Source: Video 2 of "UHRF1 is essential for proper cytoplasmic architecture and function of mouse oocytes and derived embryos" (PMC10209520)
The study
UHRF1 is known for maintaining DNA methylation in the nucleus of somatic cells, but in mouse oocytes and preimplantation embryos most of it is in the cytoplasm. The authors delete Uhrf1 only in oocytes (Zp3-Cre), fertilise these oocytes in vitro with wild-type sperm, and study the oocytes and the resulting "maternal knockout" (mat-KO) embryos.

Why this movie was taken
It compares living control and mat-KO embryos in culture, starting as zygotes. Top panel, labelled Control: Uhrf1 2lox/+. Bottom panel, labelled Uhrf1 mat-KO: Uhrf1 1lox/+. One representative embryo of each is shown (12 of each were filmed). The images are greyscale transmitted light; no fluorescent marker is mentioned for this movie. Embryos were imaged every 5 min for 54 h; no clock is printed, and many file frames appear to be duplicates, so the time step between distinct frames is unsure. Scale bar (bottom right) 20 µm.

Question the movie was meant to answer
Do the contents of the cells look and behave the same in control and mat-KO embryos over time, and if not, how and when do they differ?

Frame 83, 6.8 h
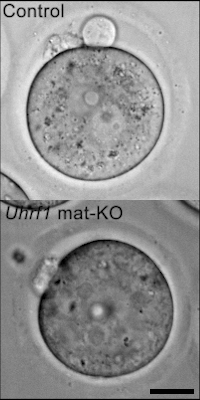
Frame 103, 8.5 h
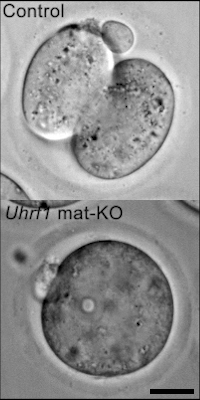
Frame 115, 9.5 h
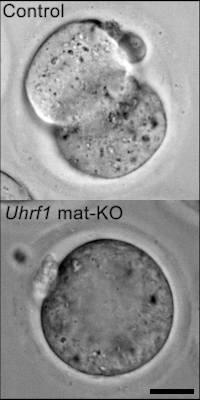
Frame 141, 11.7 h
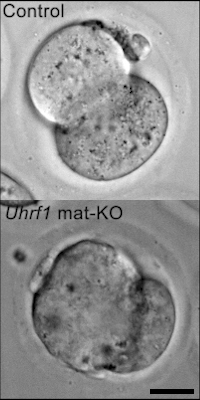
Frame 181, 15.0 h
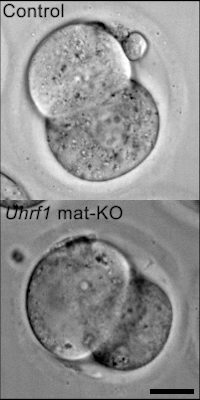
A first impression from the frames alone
Transient wavy, roughly radial structures fill the mat-KO cytoplasm before cleavage. Frames: at 10.8 h, worm-like curved outlines lie between the central clear zone and the cortex, in many places roughly radial; they are absent at 9.5 h, fade by about 11.3 h, and no equivalent appears in the control mitosis. They look like folded sheets or elongated compartments rather than granules. Inference: ER sheets, aggregated mitochondria or membranes may be gathered along astral or cytoplasmic microtubules when not held by lattices; cytoplasmic contraction folding membranes is another option. They coincide with a mitosis about 1 h longer than the control's.

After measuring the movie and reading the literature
UHRF1-lacking eggs' cytoplasm turns coarse during first division
In all 12 scored mouse zygotes made without maternal UHRF1, the cytoplasm became coarser between nuclear breakdown and the first chromosome separation, while 11 normal zygotes barely changed; clear worm-like outlines were seen in only a few.

Not tested: what the structures are made of, and why they form. No organelle or actin label exists for a mitotic mat-KO zygote, and the two papers most likely to hold a precedent could not be opened.

The wavy outlines are visible in the Video 2 mat-KO zygote. The finding that repeats is a coarsening of the cytoplasm in first mitosis, not a set of radial sheets.

In Video 2 the mat-KO cytoplasm is smoothest just after the pronuclei vanish, at about frame 111. Coarse texture builds around the clear centre, and at frames 129-133 shows curved outlines. Texture rises from 6.2 to 10.4, then falls to 7.6 at frame 135, before the furrow. Yet interphase texture had reached 9.05, so the level alone is not special to mitosis. The outlines are radial at one frame only, although injected radial lines were detected.

Video 1 gives 12 zygotes per genotype with labelled chromosomes; one control was not scorable. Aligned to each zygote's breakdown, texture rises in 12 of 12 mat-KO zygotes (mean 1.42-fold, lowest 1.17) and in none of 11 controls beyond 1.08. Two of four alternative settings give overlapping ranges, with the means still apart. Against interphase, only 8 of 12 mat-KO exceed every control. Smoothing at breakdown is below every control in 8 of 12. Worm-like outlines are clear by eye in about one to three of 12, at half the resolution. There is no group radial order, and no general fall near anaphase.

Heavy granules might hide the same change in controls. Adding the mat-KO excess to control pixels predicts 1.21-fold against 1.03 seen, so an equal-sized simple addition is unlikely, but a smaller one is possible. Mitosis is about 20 min longer in mat-KO, and the rise lies within the normal duration, so delay does not explain it.

The paper reports radical granule movement, lattice loss and displaced mitochondria and ER, without this mitosis-linked change. Wild-type mitochondria and ER ring the metaphase spindle. The likeliest reading, inferred only, is untethered organelles clumping in metaphase. Microtubule tracks, suggested by a 6% rise in tubulin texture, and actin contraction stay open.

The deciding experiment is live mitochondria, ER and actin imaging, with z-stacks, through first mitosis in both genotypes. As it stands this extends a known cytoplasmic defect; it does not establish a new structure.

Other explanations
1) Normal mitotic rearrangement hidden in controls by dense granules. For: control baseline texture is about 1.7 times higher. Against: adding the mat-KO excess to control pixels predicts a 1.21-fold rise (1.14-1.29), observed 1.03. That simulation assumes simple addition; a smaller, tethered or optically masked change is not excluded. About 20%.
2) Organelles or membranes drawn along astral or cytoplasmic microtubules (first reader). For: one transient radial peak; green tubulin texture up in mat-KO (0.0244 to 0.0258, p=0.016; control p=0.90). Against: no radial alignment over 12 embryos; projected images, 6% change. About 10%.
3) Cytoplasmic actin contraction folding membranes. For: flabby cells, raised CTTN and TLN1 reported in the paper. Against: zygote stays round while texture builds. No actin imaging, so untested. About 12%.
4) Focus, drift or display artefact. For: a stage or focus jump in both panels at Video 2 frame 129, the clearest frame. Against: texture rises before it; in Video 1 breakdown runs from frame 145 to 193 in mat-KO and controls in the same movie stay flat. About 8% for the texture as a whole; higher for the fine shape of the outlines.
5) Consequence of longer mitosis. Against: the rise is scored at 50-80 min, inside the normal duration, and occurs in mat-KO zygotes with 100 min mitoses (K0, K3, K8).

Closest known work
Nearest opened: PMC10209520 (source), same embryos, granule motion and organelle displacement; no mitosis-linked texture. PMC12339001 (opened, passages): in wild-type zygotes mitochondria and ER encircle the metaphase spindle; Drp1 loss clumps mitochondria centrally and disturbs chromosome assembly; same stage, other gene, labelled organelles. PMC13728194 (opened, passages): UHRF1 is a structural part of lattices; cites organelle disorganisation in lattice mutants; no live zygote mitosis in the passages read. Search abstracts only: PMC2935378, PMC13060343, PMC10520637. Not readable: Kan 2011 (PMC3031771) and Yu 2014 (PMC6525029) on Padi6/organelles and zygote F-actin in SCMC mutants; either might already describe this. Left as new, with that limit: label-free coarsening from breakdown to metaphase in 12/12 mat-KO and 0/11 control zygotes.

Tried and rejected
Ridge-length count: rose in mat-KO but counted granules as ridges in controls. Radial alignment as a general feature: not supported over 12 embryos, with injected lines as positive control. Worm-like outlines in the second mat-KO division of Video 2: not seen by eye, granular instead. Reversal near anaphase in Video 1: not supported; texture falls in K5 and K10, stays or rises in most, where furrowing disturbs the ring. Universal smoothing at breakdown: not supported (below all controls in 8 of 12). A check returned nothing and was rewritten as a check. Control C2 had no first mitosis in the window and was left out. Genotype was not blinded in the by-eye scoring.

